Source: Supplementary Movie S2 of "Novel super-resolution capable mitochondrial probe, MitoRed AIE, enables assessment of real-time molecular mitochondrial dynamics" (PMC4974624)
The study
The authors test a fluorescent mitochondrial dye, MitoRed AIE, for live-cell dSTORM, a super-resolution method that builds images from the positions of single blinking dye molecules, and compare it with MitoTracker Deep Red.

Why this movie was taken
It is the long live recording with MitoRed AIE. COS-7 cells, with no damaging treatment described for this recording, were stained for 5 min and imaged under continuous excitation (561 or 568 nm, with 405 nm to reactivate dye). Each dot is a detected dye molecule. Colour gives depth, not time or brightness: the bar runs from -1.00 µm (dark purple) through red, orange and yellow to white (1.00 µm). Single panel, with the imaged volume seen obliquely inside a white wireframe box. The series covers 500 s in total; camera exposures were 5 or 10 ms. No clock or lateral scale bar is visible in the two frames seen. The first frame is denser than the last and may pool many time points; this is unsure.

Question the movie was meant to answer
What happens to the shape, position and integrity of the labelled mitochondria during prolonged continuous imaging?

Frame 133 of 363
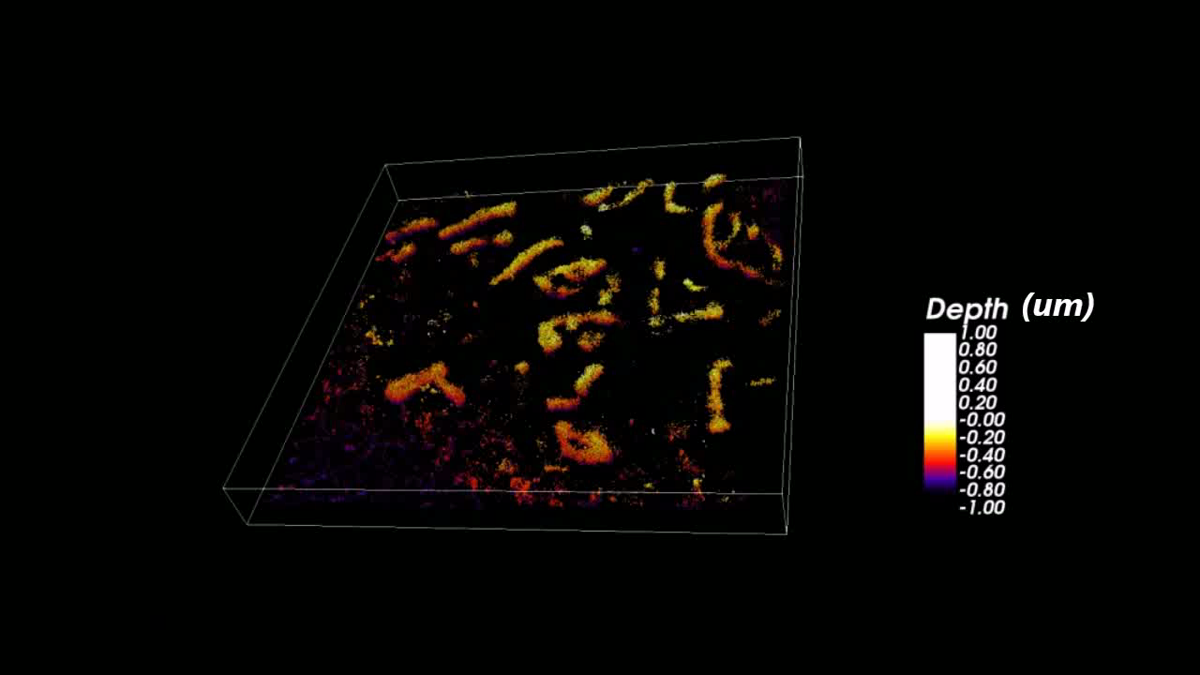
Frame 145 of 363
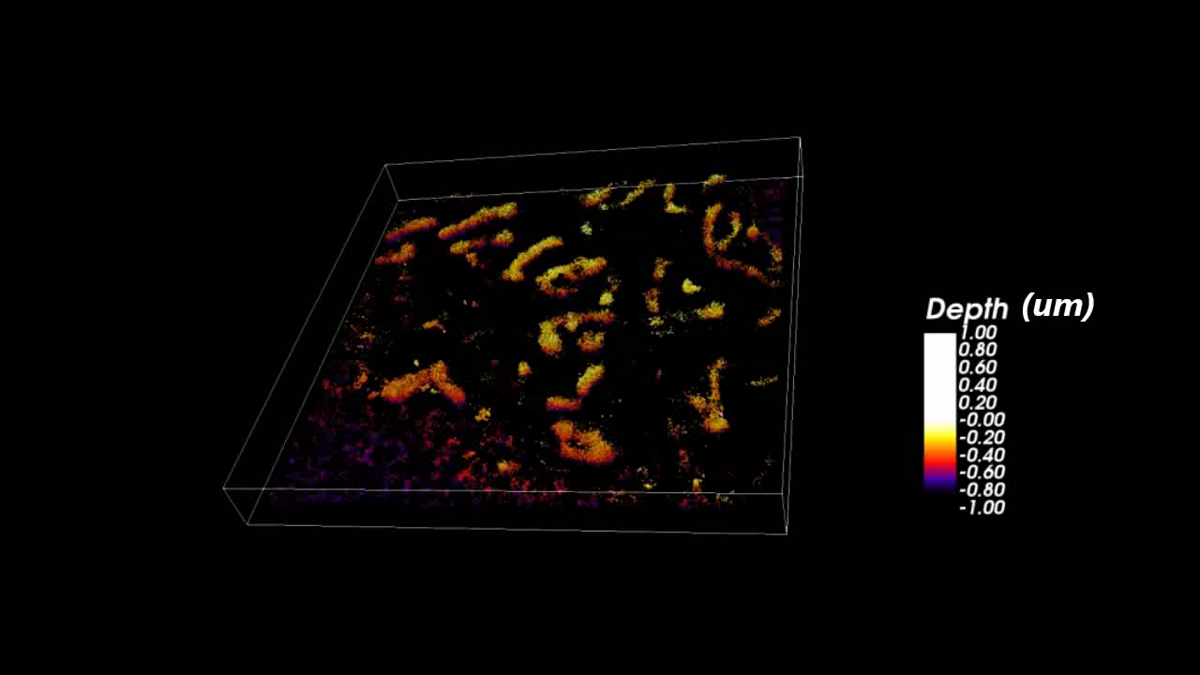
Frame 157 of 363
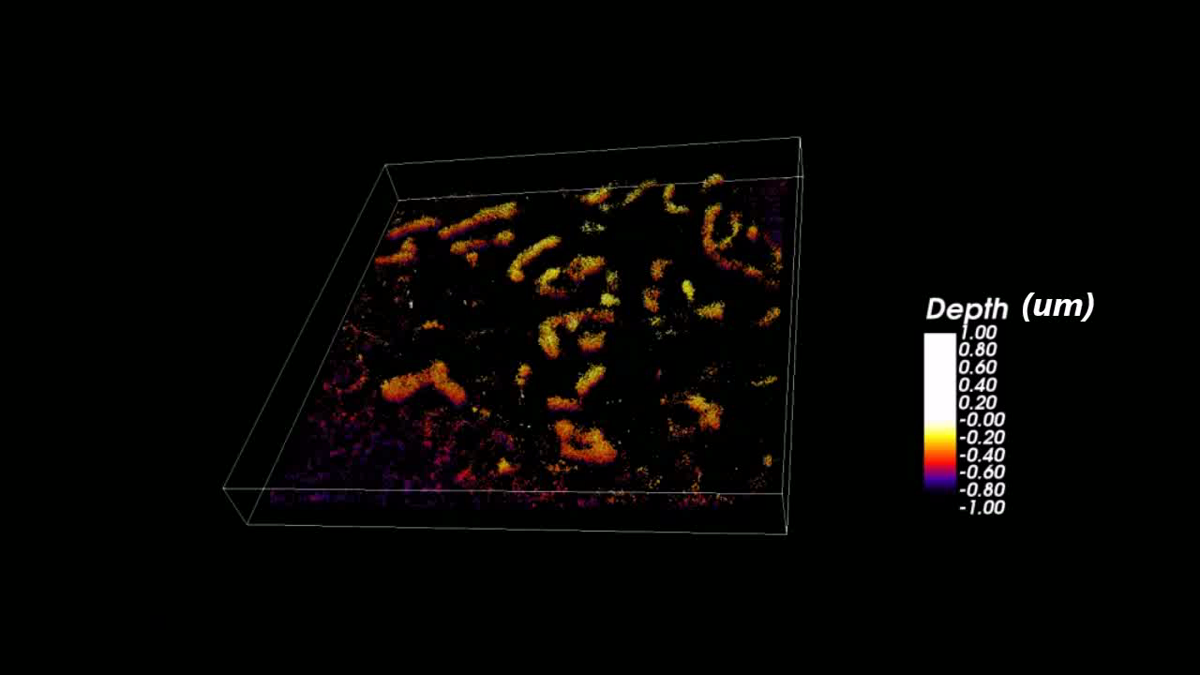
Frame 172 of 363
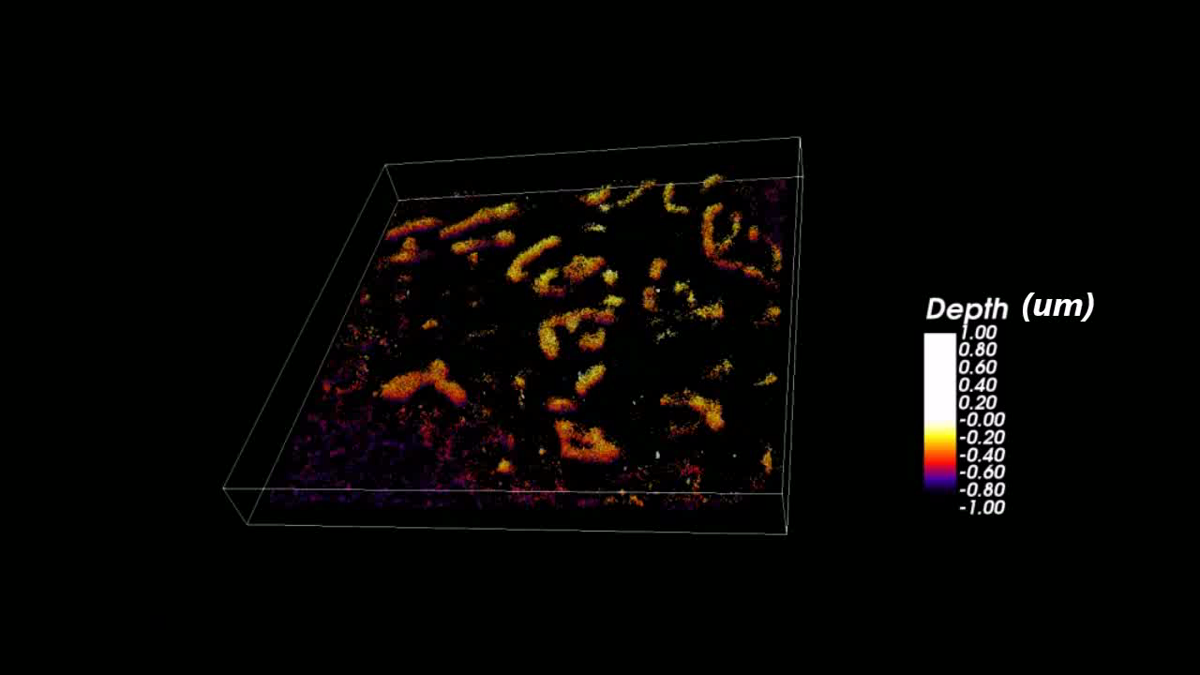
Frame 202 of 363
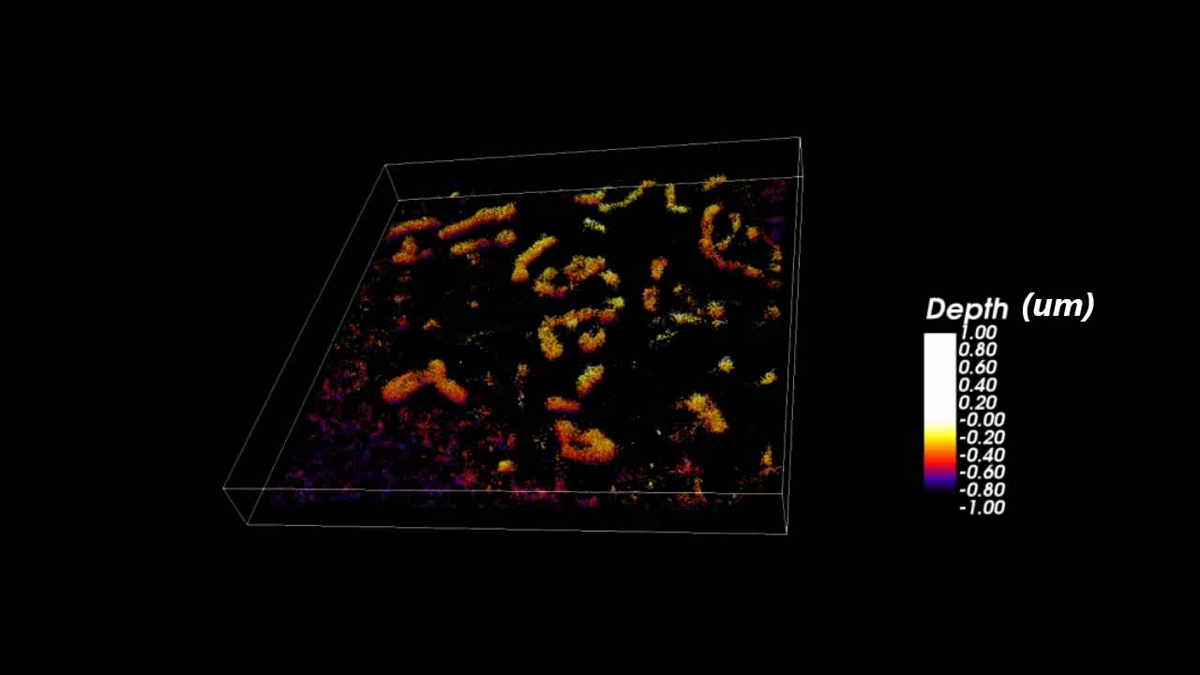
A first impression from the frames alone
One mitochondrion moves sideways by swinging one end and then the other. Seen: the upright rod becomes oblique with its lower end nearly in place (about frames 145 to 157). Later its lower end crosses to the opposite side while the upper end stays (about 206 to 217), and the new pose lasts to the end. Established: kinesin pulls mitochondria and tubules along microtubules, and ER contacts can hold them. Inference: the tether alternates between the two ends, a 'stepping' mode of displacement rather than ordinary sliding. The overlapping windows superimpose old and new poses, so the forked intermediates are not branches. Two steps of one organelle are thin evidence for a general mode.

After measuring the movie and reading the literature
One mitochondrion changed pose twice; stepping not shown
One rod-shaped mitochondrion in a live cell changed pose in two jumps, but only the second is a clear swing of one end; in the first its upper shaft disappeared and a small piece was later seen at the old tip position, so a 'stepping' way of moving is not shown.

What could not be shown comes first. The claim of end-alternating 'stepping' needs short separate time windows, repeats across many organelles, and markers for microtubules and ER. The raw localisations and markers are absent. A count over 17 elongated objects in widely spaced windows found no clean case in which one end moved and then the other; among 11 successive one-end pairs only one changed end, in an object that was probably mis-segmented. The same detector missed the mitochondrion in question, so this is weak evidence, but it does not help the claim.

The pose changes themselves are real: static neighbours shift by 0.0-0.4 um per window. The movie refreshes every third file frame and pools about six to ten refreshes, so the forked shapes are overlaid poses. I examined newly added signal and mapped the view onto face-on Movie S3.

In the first jump, new molecules appear as a knob beside the middle of the shaft, not along an arc from the top tip. The upper shaft then disappears, the lower tip stays within about 0.3 um, and a thin tip grows left and later withdraws. A compact piece sits at the old cap position from frame 164 onward. I favour detachment or retraction of the shaft, but three results go against certainty: the cap position is empty at 155-161, a faint thread between cap and body is visible at 218-260, and the sudden fall in measured length is partly the old pose leaving the pooled window. An intact fold with a newcomer at the cap position remains a serious rival.

The second jump, frames 203-215, is one clear one-end swing: the lower end leaves the right and appears at the left, roughly 1.6 um away, with unchanged length, while the upper end is nearly, not perfectly, still. A faint signal already lay at the landing site.

A second rod, in Movie S7 of the same recording, moves one end and later the other, but it shortens and its ends move in opposite directions.

The paper does not discuss this organelle; it cites the movie for survival over 500 s. Fig. 2A and Movie S3 nevertheless plot the displacement in time colours. Tubule extension, withdrawal and loss under tension are known in COS-7 cells, and sideways motion with microtubules is known in melanocytes. What remains new is the order of events in one organelle. Its cause is untested, and its interest is low.

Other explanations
1) Intact fold: the upper arm folded left, its tip becoming the thin extension, and the later cap is another mitochondrion. About 0.33. For: cap and shaft disappear together; curved length at 182 is about 2.8 um by eye, near the original; lower end stays. Against: mid-shaft knob first, no swept intermediates in the new-signal images, extension about 6 updates later, cap returns at the same place. 
2) Replacement by, or merging with, another mitochondrion or depth change. About 0.12. For: faint signal lay at the lower-left site from frame 116 (ROI 0.03-0.18). Against: lower-right empties as lower-left fills; length unchanged; depth colour of the moving end similar (green/red 0.53 to 0.50). 
3) Alternating-tether stepping as a distinct mode. About 0.03. For: in step 1 the lower, in step 2 the upper, end is the quieter. Against: 1 organelle, 2 events, second end would differ by chance half the time; no clean repeat in 17 objects (weak test); S7 rod shortens instead. 
4) Pure drift or rendering artefact: about 0.02; pooling explains forks but not lasting new poses.

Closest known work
Nearest opened: PMC10998583 (passages): COS-7 mitochondria put out thin tubules that retract or disconnect, driven by tension and nearly absent after nocodazole. Same: cell type, thin extension and withdrawal, possible loss of a piece. Differs: outer-membrane marker, hundreds of events, no sequential relocation of two ends. 
PMC10008531 (passages): mitochondria bend and move laterally with neighbouring microtubules, with transient tethering inferred. Same: sideways motion and bending. Differs: Xenopus melanocytes, shape fluctuations rather than discrete one-end jumps. 
Abstract only: PMC7478960 (KIF5B tubulation); PMC11245118 (ER-actin and organelle movement). 
Left as new: only the order of events in this one organelle. Four searches found no paper on end-alternating mitochondria; they cover open titles and abstracts only.

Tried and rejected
Stage drift: rejected, static neighbours. Forks as branches: rejected, pooled windows. Simple tip swing in step 1: not supported by new-signal images, but an intact fold is not excluded. Abrupt shortening in step 1: my first reading, withdrawn as proof because the pooled window makes the old pose vanish at once. Full fission of the cap: not shown (cap site empty 155-161; faint thread 218-260). Alternation across objects: no clean case, but the detector also missed the target. First lag correlation gave NaN, rerun. Automatic scale-bar reading failed (a check read 2 px), scale by eye. Depth colour as identity test: only weakly supportive.

